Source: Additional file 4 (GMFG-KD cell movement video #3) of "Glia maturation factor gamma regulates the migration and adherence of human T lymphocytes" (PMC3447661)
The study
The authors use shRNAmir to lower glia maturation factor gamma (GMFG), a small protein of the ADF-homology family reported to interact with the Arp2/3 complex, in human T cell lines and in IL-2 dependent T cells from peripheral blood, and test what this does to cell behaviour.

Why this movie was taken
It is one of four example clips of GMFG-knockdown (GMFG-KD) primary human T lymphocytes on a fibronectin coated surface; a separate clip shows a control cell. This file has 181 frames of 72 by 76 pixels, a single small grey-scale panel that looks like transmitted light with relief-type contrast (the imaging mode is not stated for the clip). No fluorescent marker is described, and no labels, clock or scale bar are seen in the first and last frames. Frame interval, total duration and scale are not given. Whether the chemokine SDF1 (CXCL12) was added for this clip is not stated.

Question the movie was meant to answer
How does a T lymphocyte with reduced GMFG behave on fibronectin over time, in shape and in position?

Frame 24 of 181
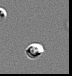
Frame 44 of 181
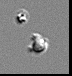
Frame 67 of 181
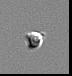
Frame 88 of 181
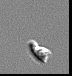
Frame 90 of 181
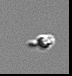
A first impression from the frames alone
The durable rear anchor may start as a minor side protrusion while the cell is at its flattest. At frame 37 the cell has low relief, consistent with spreading, and carries a small knob on its upstream margin. At frames 42-44 the short process tip lies almost at that knob's position, and at frame 52 the tail tip is still close by. The later anchor can therefore be traced back to a protrusion rather than to an old uropod. Inference: a nascent contact made during spreading may mature into a lasting adhesion and so impose the rear of the cell. That would be adhesion-first polarity, not front-first. Before this the cell changed axis without an obvious fixed point.

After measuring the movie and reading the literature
A stuck T cell pivots about an old end
In one T cell, the small side knob does sit where the later tail is anchored, but that spot was already one end of the cell several frames earlier, so it looks more like a leftover of a cell that cannot let go than a new contact that creates a new rear.

What cannot be tested comes first: there is no adhesion marker, so neither the first reader's idea nor mine about a lasting contact is proved. This is one event in one cell.

A T cell with little GMFG sits on fibronectin and sends out fronts without leaving. The first reader proposed that its tail anchor was born as a side knob at frame 37 and so set the rear.

The place is right. The knob near (28,48) in frames 34-37 lies about 2 px or less from the process of 42-44 and the tail of 49-54. Its outline points stay at the edge in all of the next 20 frames, against a median of 0.40 for the whole outline, while a second knob is gone by frame 39.

The birth story fails. By the cell's long axis, the site is an end in frames 29-32, on the flank in 33-36, and an end again in 39-43 and 48-55. A flat lamella lies opposite it in 29-31, so I infer that it was the rear. The body turned and left its old end as a side knob. Frame 37 is not the flattest frame either.

Several measurements limit this. Frame 38 shows no knob, with a match of 0.09 at the site, though the outline still touches it. In 24-28 the site is off axis and a rear lobe lies lower, so the exact spot may have been chosen at 29-32. Before frame 37 the left edge is no steadier than the right. The long edge run, frames 11-91, is before about frame 29 only a still outline.

Pinning in general repeats: 4 of 4 knockdown cells keep a spot covered for at least 116 frames, and the single control cell for 26 at most. Frame intervals are unknown, so this compares frames, not time. The knob-to-anchor step was seen in 0 of 2 windows of other knockdown movies.

The source paper already reports cells unable to detach and processes extending and retracting from a fixed point, with more adhesion and beta1 integrin biased to the tail. Tethered rears are known in calpain-blocked T cells and rear-first polarity in fibroblasts. What remains is a small open question: does one contact outlive the rounding at frame 38? It would take an adhesion marker to tell.

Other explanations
1. First reader's version: a fresh side protrusion near frame 37 matures and imposes the rear. About 5%. For: the site is on the flank in 33-36 and becomes the end later; a competing knob is lost. Against: it was an end in 29-32; no knob in 38; no such birth in 2 other windows.
2. Contact chosen at about frames 29-32 inside the rear, then kept. About 15%. For: off axis and rear lobe lower in 24-28, then steady. Against: (28,47-48) lies within 2 px of the outline from frames 8-11, though this may be only a still cell border.
3. Contact lost in frame 38 and re-made at the same place, by chance or on a sticky patch. About 10%; the imaging cannot separate it from continuity, and a cell that hardly moves makes coincidence likelier.
4. Flow pushing the body to one side of a tether: could bias the side, but the body angle ranges over 119 degrees, so steady flow alone does not fit.
5. Shading or segmentation artefact: unlikely for 42-44 and 49-54, where the process is visible by eye; possible for the outline-only edge before frame 29.

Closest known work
PMC3447661 (source, opened): nearest. Same cells; fixed point and failure to detach stated. What is left: only the frame-by-frame history of one anchor in one cell.
PMC2994845 (opened, passages): calpain-inhibited T cells keep the trailing edge attached and elongate on ICAM-1; same tethered rear, different integrin and perturbation, with LFA-1 labelled.
PMC7463699 (opened, passages): fibroblasts mostly polarise by establishing the rear before the front, and FAK stabilises it; same rear-first idea, different cell type and start.
PMC5863766 (opened, passages): Dictyostelium starts migration by rear retraction or front protrusion according to the cue; not about an adhesion fixing the rear.
PMC3808352 (abstract only): filamin-A null neutrophils polarise but retract the uropod poorly.

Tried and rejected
Background registration for drift (no texture). Patch correlation (biased by shading), replaced by mask-edge runs. First control segmentation took in a background border and was redone. Opening-based protrusion area was noisy. My first draft called the site the old rear throughout; the axis test limits this to frames 29-32, and the probability was lowered. Searches for anchor birth from a nascent contact in lymphocytes found no direct match among the returned titles and openings.

